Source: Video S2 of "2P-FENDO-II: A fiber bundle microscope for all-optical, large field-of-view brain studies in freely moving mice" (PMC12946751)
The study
The authors build a head-mounted two-photon fiber-bundle microscope that images calcium and photostimulates chosen neurons in freely moving mice.

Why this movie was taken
It tests patterned photostimulation. Wild-type mice were injected with AAVs for jGCaMP7s (calcium sensor, brighter when calcium rises) and the opsin ChRmine, in barrel cortex (wS1; spots on cell bodies) or cerebellar cortex (CbC; dendrite-shaped patterns on Purkinje cells). Circle: field of view, about 480 µm across. Blue or yellow outlines: targeted cells of each pattern; white outlines: some non-targeted cells. Right: dF/F traces, targeted cells in red; scale bars 100% and 10 s. A cage camera view is also shown. Vertical red lines: photostimulation (1,030 nm; ten 20 ms pulses at 4 Hz), four times per acquisition. Imaging at 4 Hz, played 10x; pauses at the second photostimulation. Close-ups of one photostimulation play at 2x, with signal above the minimum projection in red-hot over that projection (black and white).

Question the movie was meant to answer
How does calcium signal in targeted and non-targeted cells behave around each photostimulation?

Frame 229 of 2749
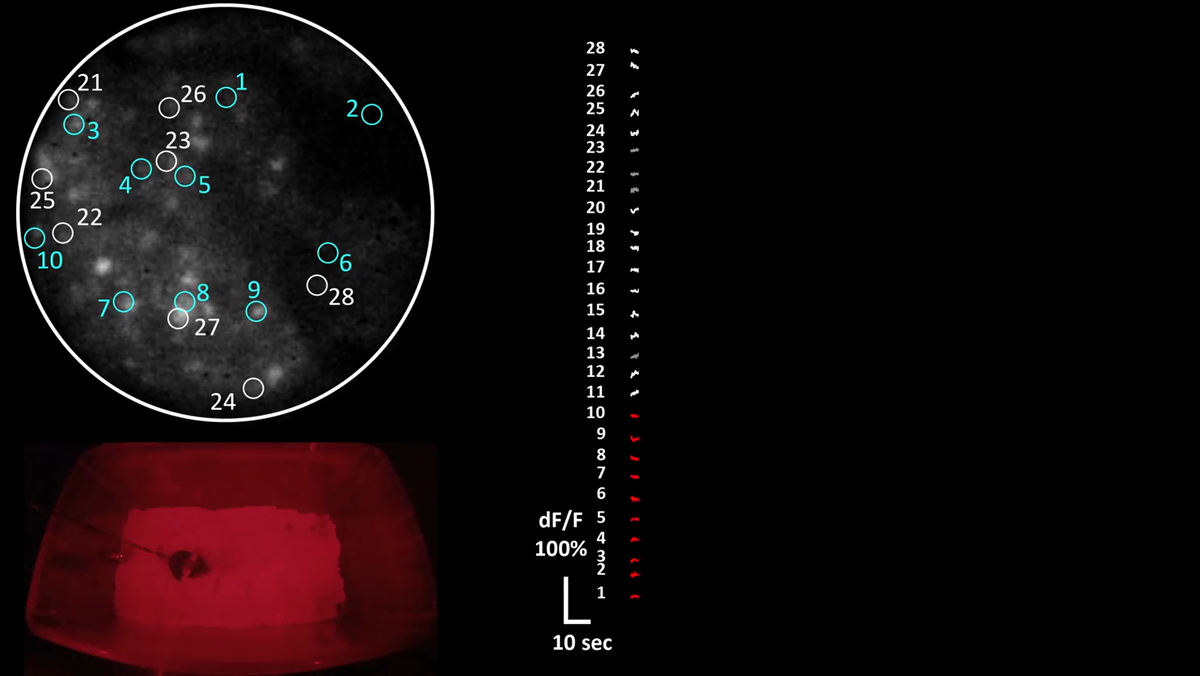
The circular outlines over cell bodies indicate neurons of barrel cortex, which processes whisker touch, in a freely moving mouse tethered by the fiber bundle. These neurons carry two introduced proteins. ChRmine is a light-gated cation channel: when 1,030 nm light opens it, inward current should depolarize the cell and, if threshold is reached, trigger spikes. Spikes open voltage-gated calcium channels, and jGCaMP7s brightens as it binds the entering calcium. The sensor is sensitive but decays slowly, so spikes from a 4 Hz pulse train should sum into one sustained rise.

Ten neurons (1–10) are targeted by this pattern, and cells 11–28 serve as untargeted comparisons. Some lie very close to a target, such as 27 beside 8 and 23 near 4 and 5, so they test how tightly excitation is confined. A rise in them could reflect stray light on their own ChRmine, signal from neighbouring neurites, or synaptic drive through local circuits.

The network is now at baseline, before any photostimulation. The first few seconds of trace are nearly flat in both groups, with no stimulus mark. Resting fluorescence is uneven, and some of the brightest cells are not outlined, probably reflecting differences in expression, focal depth or ongoing activity.

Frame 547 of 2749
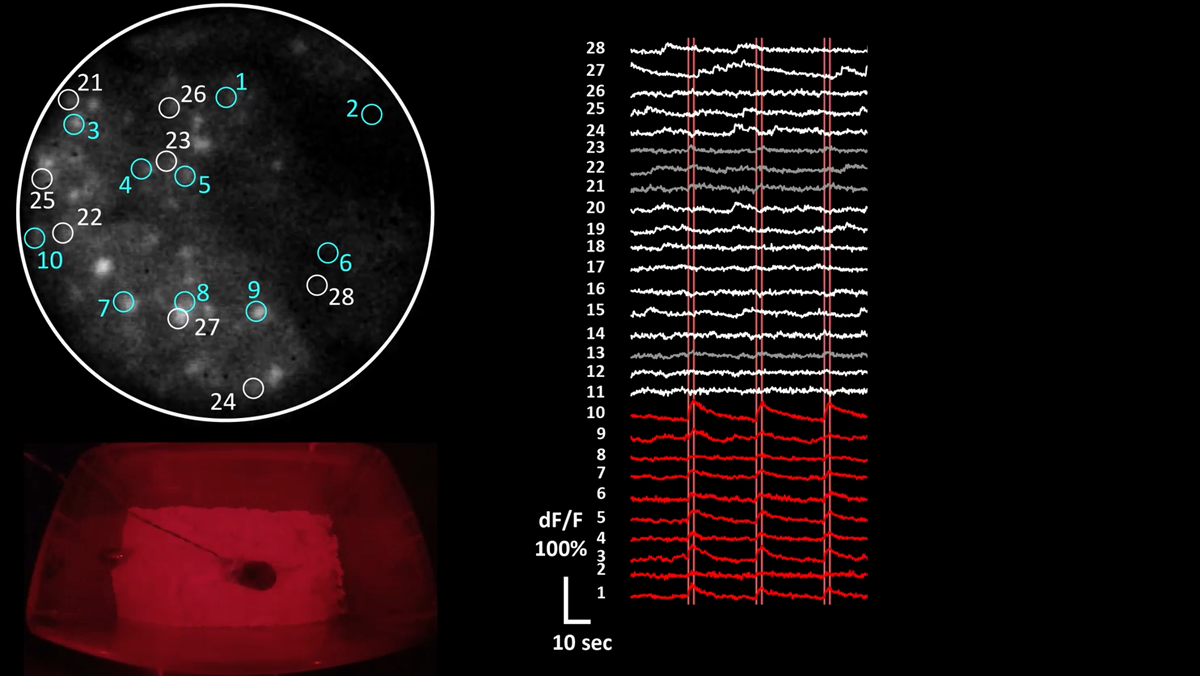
The targeted neurons now respond to each of three photostimulations, about 27 s apart, while the mouse moves around its cage. Calcium climbs within the roughly 2.5 s pulse train, then falls over many seconds. This fits spikes summing during the train, followed by slow calcium clearance and unbinding from jGCaMP7s; continued firing could lengthen the tail.

Responses are unequal: cell 10 rises by roughly 30% dF/F, 1, 3 and 5 by about 15–20%, 4, 6, 7 and 9 by about 10%, and 2 and 8 by only about 5%. Differing ChRmine or sensor expression, focal depth or delivered light could explain this. Cell 10 keeps responding at nearly the same strength.

Most untargeted cells show no locked rise. Cells 15, 24 and 27 fluctuate between stimuli, probably from ongoing cortical activity, and 27 does not follow the light despite lying beside target 8. Cells 13, 21, 22 and 23, whose traces are drawn dimmer than the others, make small stimulus-timed bumps of a few percent; 23 lies between 4 and 5, 21 near 3 and 22 near 10. Stray excitation, neurite signal or synaptic drive remain possible.

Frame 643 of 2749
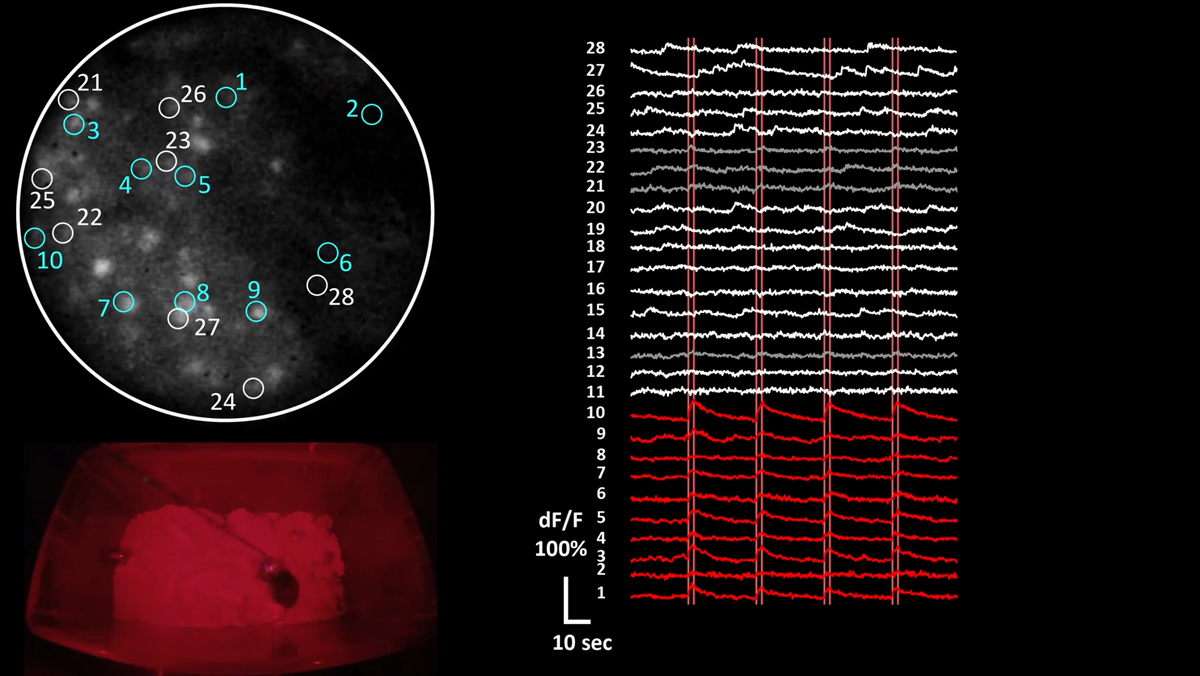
The targeted neurons answer the fourth photostimulation as they did the third, so the ChRmine-driven response recurs reliably while the mouse moves between different parts of its cage. Cell 10 again climbs by about 30% dF/F during the pulse train, with smaller rises in 1, 3 and 5 and still little in 2. Any weakening after the first trial therefore does not clearly progress, which argues against cumulative loss of opsin current or excitability.

Cell 10 loses more than half of its rise in 10 s and takes roughly 20 s to approach baseline. In other work jGCaMP7s decays within a few seconds after brief firing, so sensor unbinding alone is a poor explanation; a heavy calcium load, slow extrusion or continued spiking probably contributes.

Untargeted neurons mostly keep their own timing. Cells 15 and 28 rise well before the fourth train, and 27 rises both before it and several seconds after, probably reflecting ongoing cortical activity. Cell 25 copies its neighbour 15 throughout the recording although neither is lit, so these two share a signal, probably through overlapping neurites or optical mixing. Any fourth-trial bump in 21–23 is small, leaving local spread or synaptic drive unresolved.

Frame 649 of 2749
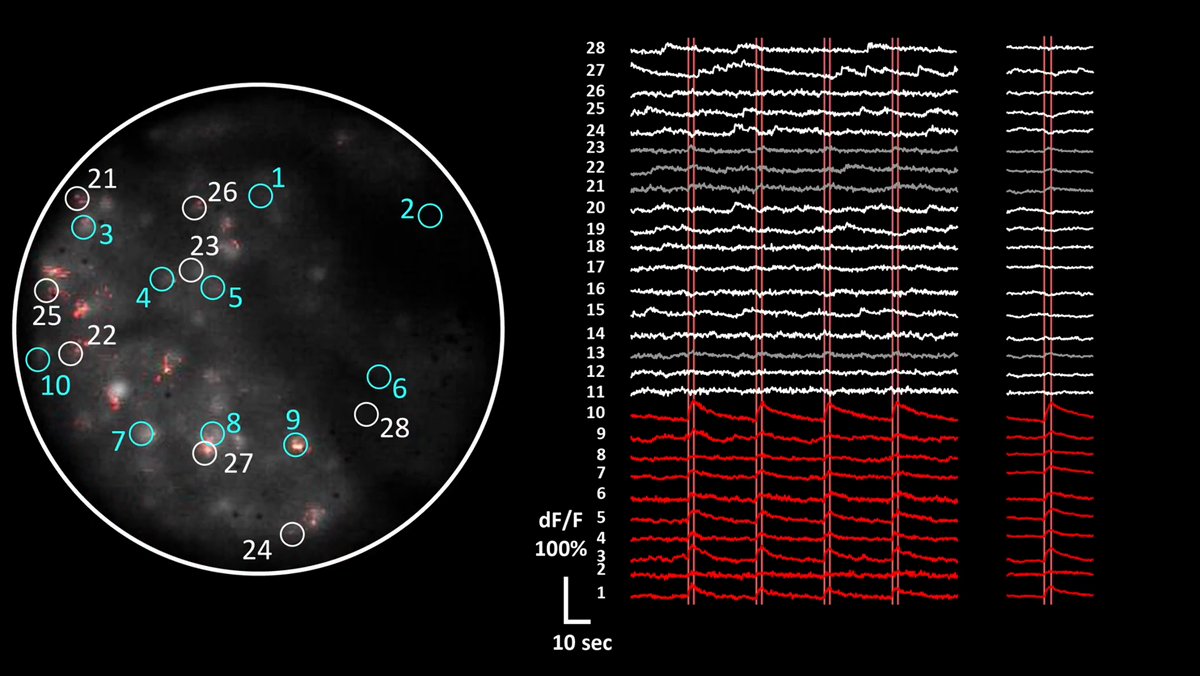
The barrel cortex neurons are probably shown just before a pulse train. Strong responders 1, 3, 5 and 10 have little jGCaMP7s signal above their minimum, so their ChRmine-driven calcium rise has not begun. Target 9 and several unoutlined cells are already above minimum, as is tissue where 8 and 27 meet. This fits ongoing cortical spiking, although thin patches beside bright cell bodies could come from slight brain movement. The patches near 25 change within a fraction of a second, too briefly to say that any cell switched on or off.

The new, smoother single-stimulus traces are probably averages over the four trials. If so, locked rises survive in most targets, adding 4, 6, 7 and 9 to the clear responders at about 12–14% dF/F, while 2 and 8 stay weak at 6–7%. Most untargeted cells flatten, as expected if their fluctuations were independent of the light. Cells 13, 21, 22 and 23 keep small bumps of about 4–6%, so any spread or synaptic recruitment is modest.

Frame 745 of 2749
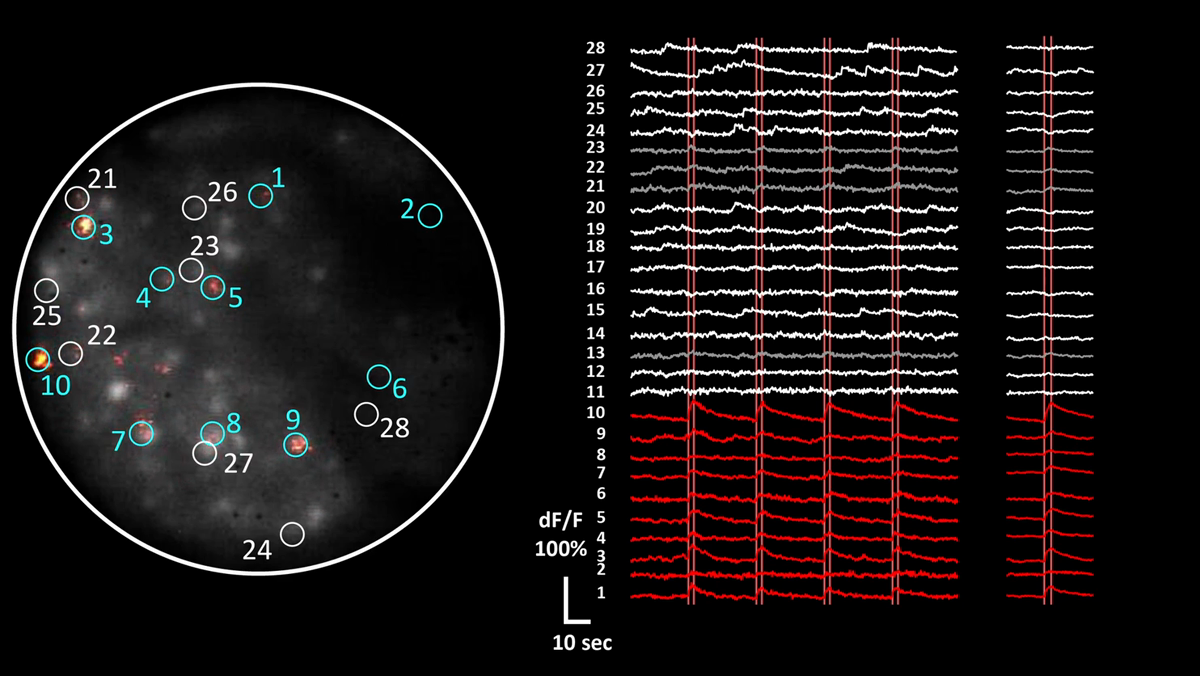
The targeted neurons convert the light train into calcium that builds to a peak in their cell bodies and outlasts it. Early in the train jGCaMP7s rises faintly in 1, 3, 5 and 10; by later pulses 4, 7, 8 and 9 are bright too, as expected if ChRmine-driven spikes accumulate calcium. Target 8 therefore does respond, though its dF/F is small, perhaps because its resting signal is high. Target 2 shows no visible rise and 6 only a trace; in 6, a small absolute gain over dim fluorescence could still give its dF/F response.

About 5 s after the light ends, 1, 4, 7 and 8 are nearly at their minimum and 9 is back at its raised pre-train level, while 3 and 10 keep about two-fifths of their peak and 5 about one-fifth, probably from heavier calcium loads or continued firing.

Cell 27 hardly rises beside active 8, supporting tight confinement. Cells 21 and 22, beside 3 and 10, brighten through the train and fade within a few seconds. Cell 23, between 4 and 5, lights only as briefly as the scattered signal between targets, which largely vanishes by the end of the light, fitting brief neurite activation or stimulation-light contamination.

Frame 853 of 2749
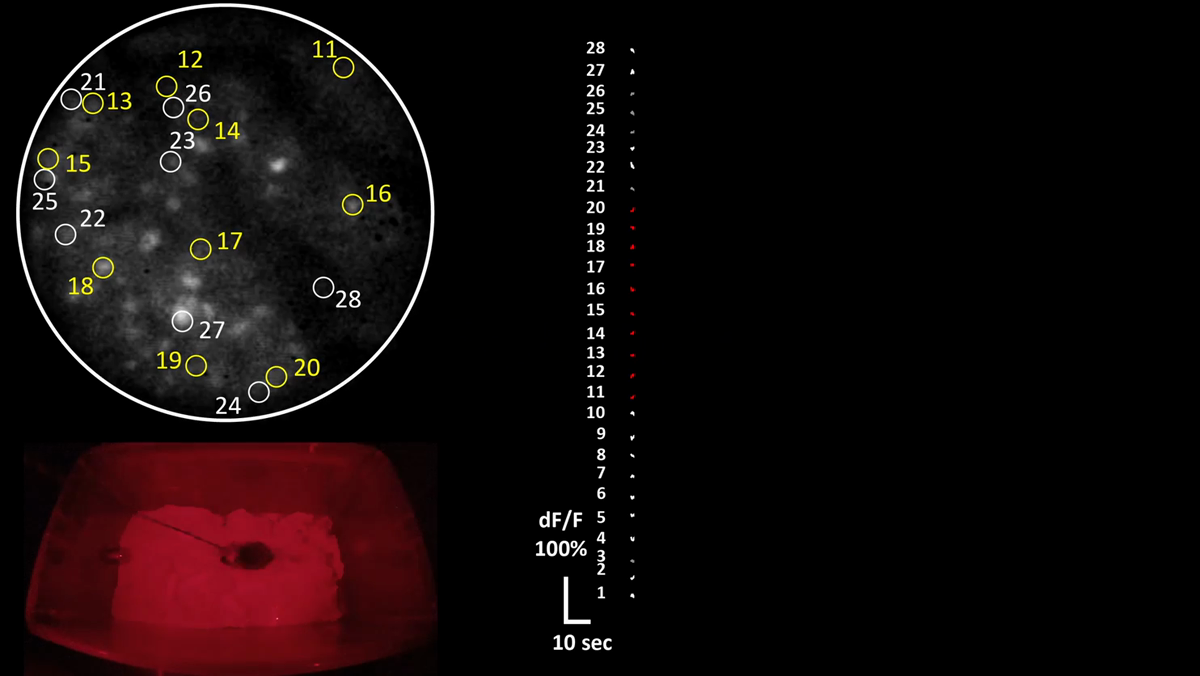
The same barrel cortex network is now at rest at the start of a new recording, with the roles reversed: neurons 11–20 will receive the light, and 1–10 become untargeted. Because 11–20 mostly ignored the first pattern, a rise in them now would show that they carry working ChRmine and had stayed quiet because the light missed them. Silence in 1–10 would confirm the reverse. No stimulus has been given and the traces have barely begun, so neither can be judged yet.

The new targets have close neighbours that test confinement, most about 25–30 µm away centre to centre: 21 beside 13, 25 beside 15, 26 between 12 and 14, and 24 beside 20. Most targets are dim, 16 and 18 less so. Cell 27 is bright without stimulation, whereas its minimum signal was low, which could reflect ongoing activity or a small focus shift. The site of cell 10, outward of 22, is no longer conspicuously bright, so its earlier calcium load has probably cleared.

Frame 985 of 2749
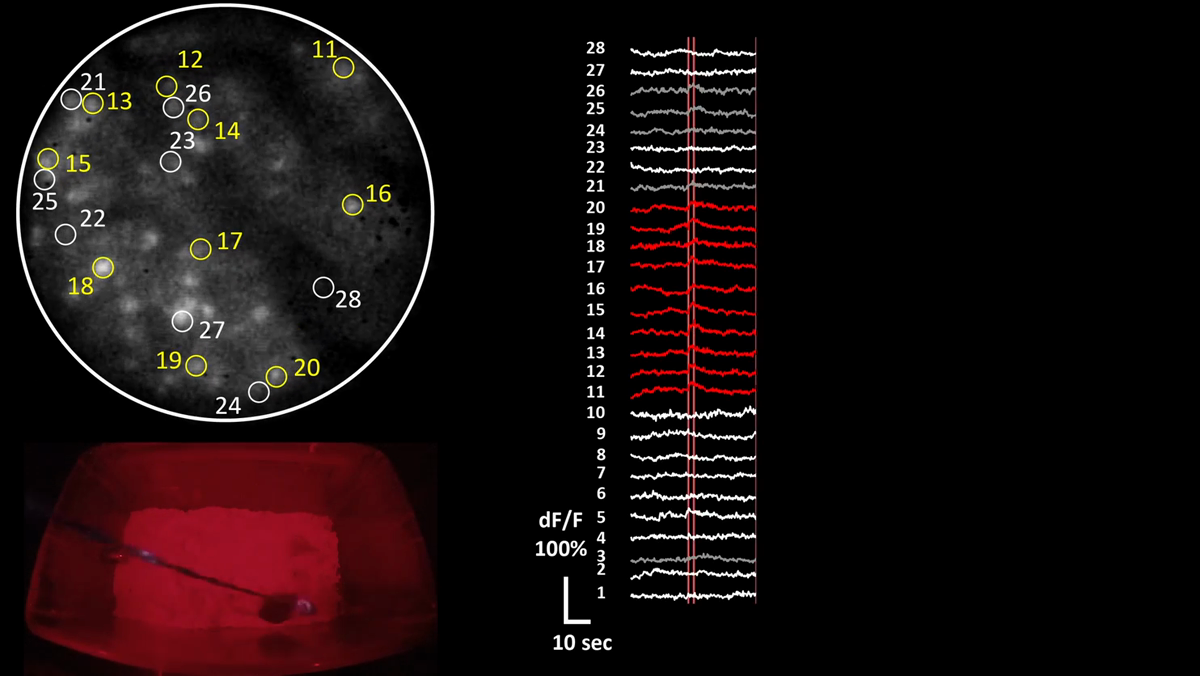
Neurons 11–20, quiet under the first pattern, now respond when they are targeted, so they carry working ChRmine and had been quiet because little light reached them. In most, jGCaMP7s climbs during the first train, by only about 10–20% dF/F, then falls over several seconds. Cell 19 was already rising, so ongoing activity probably contributed to its peak. The second train is only starting, so repeatability cannot be judged.

Most former targets show no clear locked rise. Strong responder 10 stays silent, so its earlier response depended on the light pattern. Cell 5 bumps at the train, but similar spontaneous steps precede it. Close neighbours 21, 25 and 26 rise by roughly 10%, as does 3 by less; their traces are again drawn dimmer, along with 24. Stray light, shared neurite signal or synaptic drive could explain this.

Cell 27's trace is nearly flat, so its brightness is weak evidence of spontaneous spiking; a focus shift could explain it. An unoutlined bright cell between 14 and 16 dims around the first train and stays dim, perhaps after its own activity ended.

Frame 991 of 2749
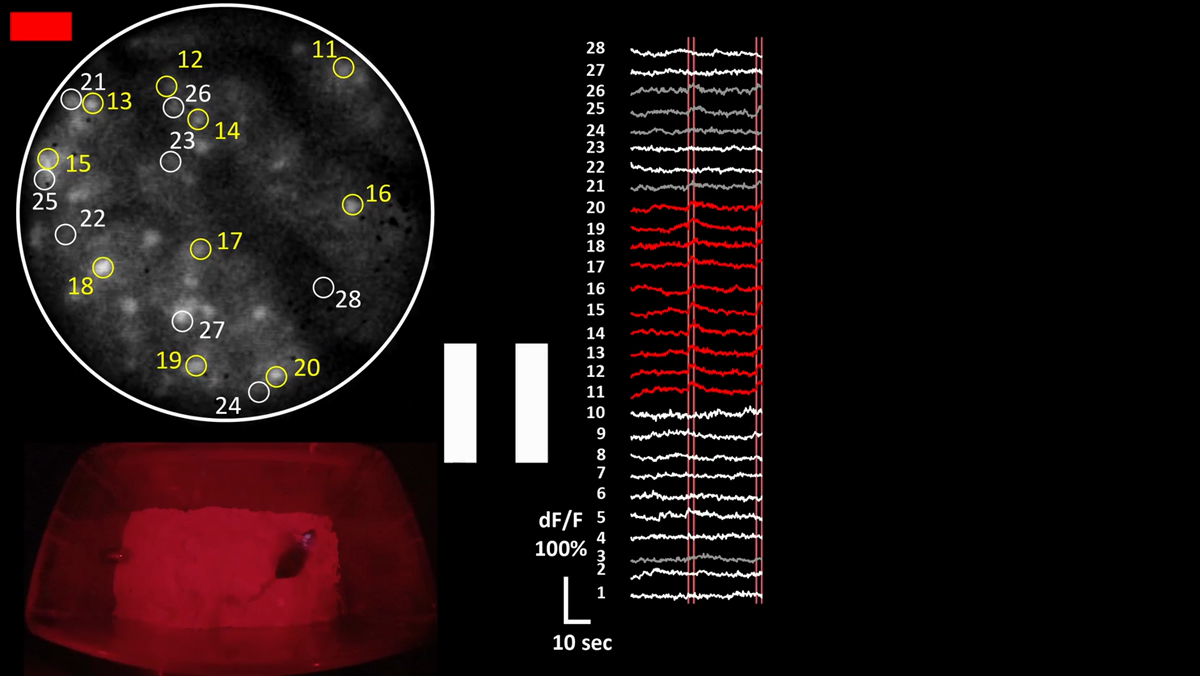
The targeted neurons are loading calcium again during the second pulse train, so the second pattern's response is beginning to repeat. Cells 11, 13, 14, 15, 19 and 20 brighten in the tissue over the train, and several of their traces turn upward, as expected if each light pulse opens ChRmine and the resulting spikes add calcium faster than the cells clear it. The mouse turns and moves along the cage in the same interval, so the drive works during locomotion.

Confinement differs between neighbours. Cell 24 stays dim although it nearly touches brightening 20, whereas untargeted 25 brightens by almost half together with adjoining 15, and 21 gains a little beside 13. Former targets, including 10, show no comparable jump. Fainter, diffuse brightening between cells could be driven neurites or stimulation-light contamination.

Unoutlined cells around 27 change in both directions: one toward 17 dims while one toward 18 brightens. That probably reflects independent activity, but brain movement or a focus shift as the animal turned could contribute.

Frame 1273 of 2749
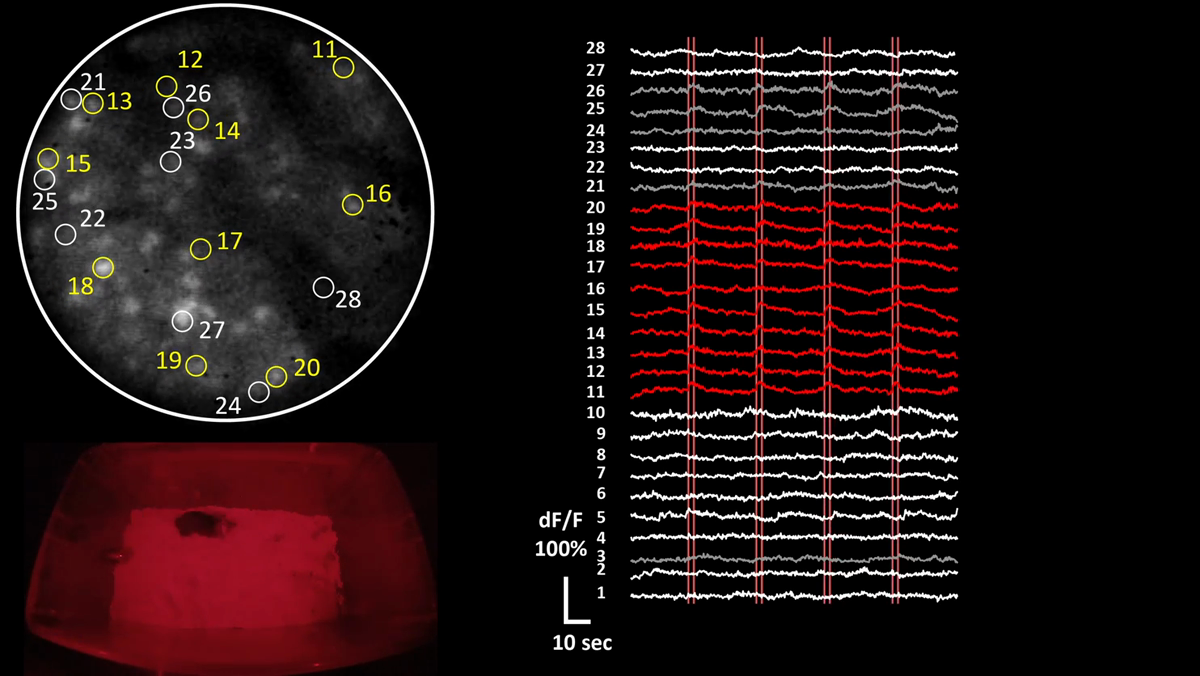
The neurons of the second pattern have now gone through all four trains, and most respond each time, so light reliably recruits this group too while the mouse crosses its cage. Cells 11–15 and 19 rise by about 7–20% dF/F at each stimulus, about 27 s apart, and sink back before the next, with no clear fading that would suggest exhausted ChRmine current or excitability. The whole field dims by about a third before the fourth train and recovers afterwards while most traces stay level, so the traces report clearance better than tissue brightness does.

Former targets, including 10, still wander without locking to the light, which completes the reversal. Cell 25, however, rises at every train and copies adjoining 15. It matched 15 just as closely between trains, and did so under the first pattern when neither was lit, so shared signal from overlapping neurites or optical mixing is a better explanation than stray light on 25. The slow fall of both after the fourth train is weaker evidence, because 13 and 21 on the same side also end low, perhaps from a focus shift. Cell 26 shows smaller bumps, clear at some trains, whereas 24 beside 20 barely rises. Cell 28 rises between trains, probably spontaneously.

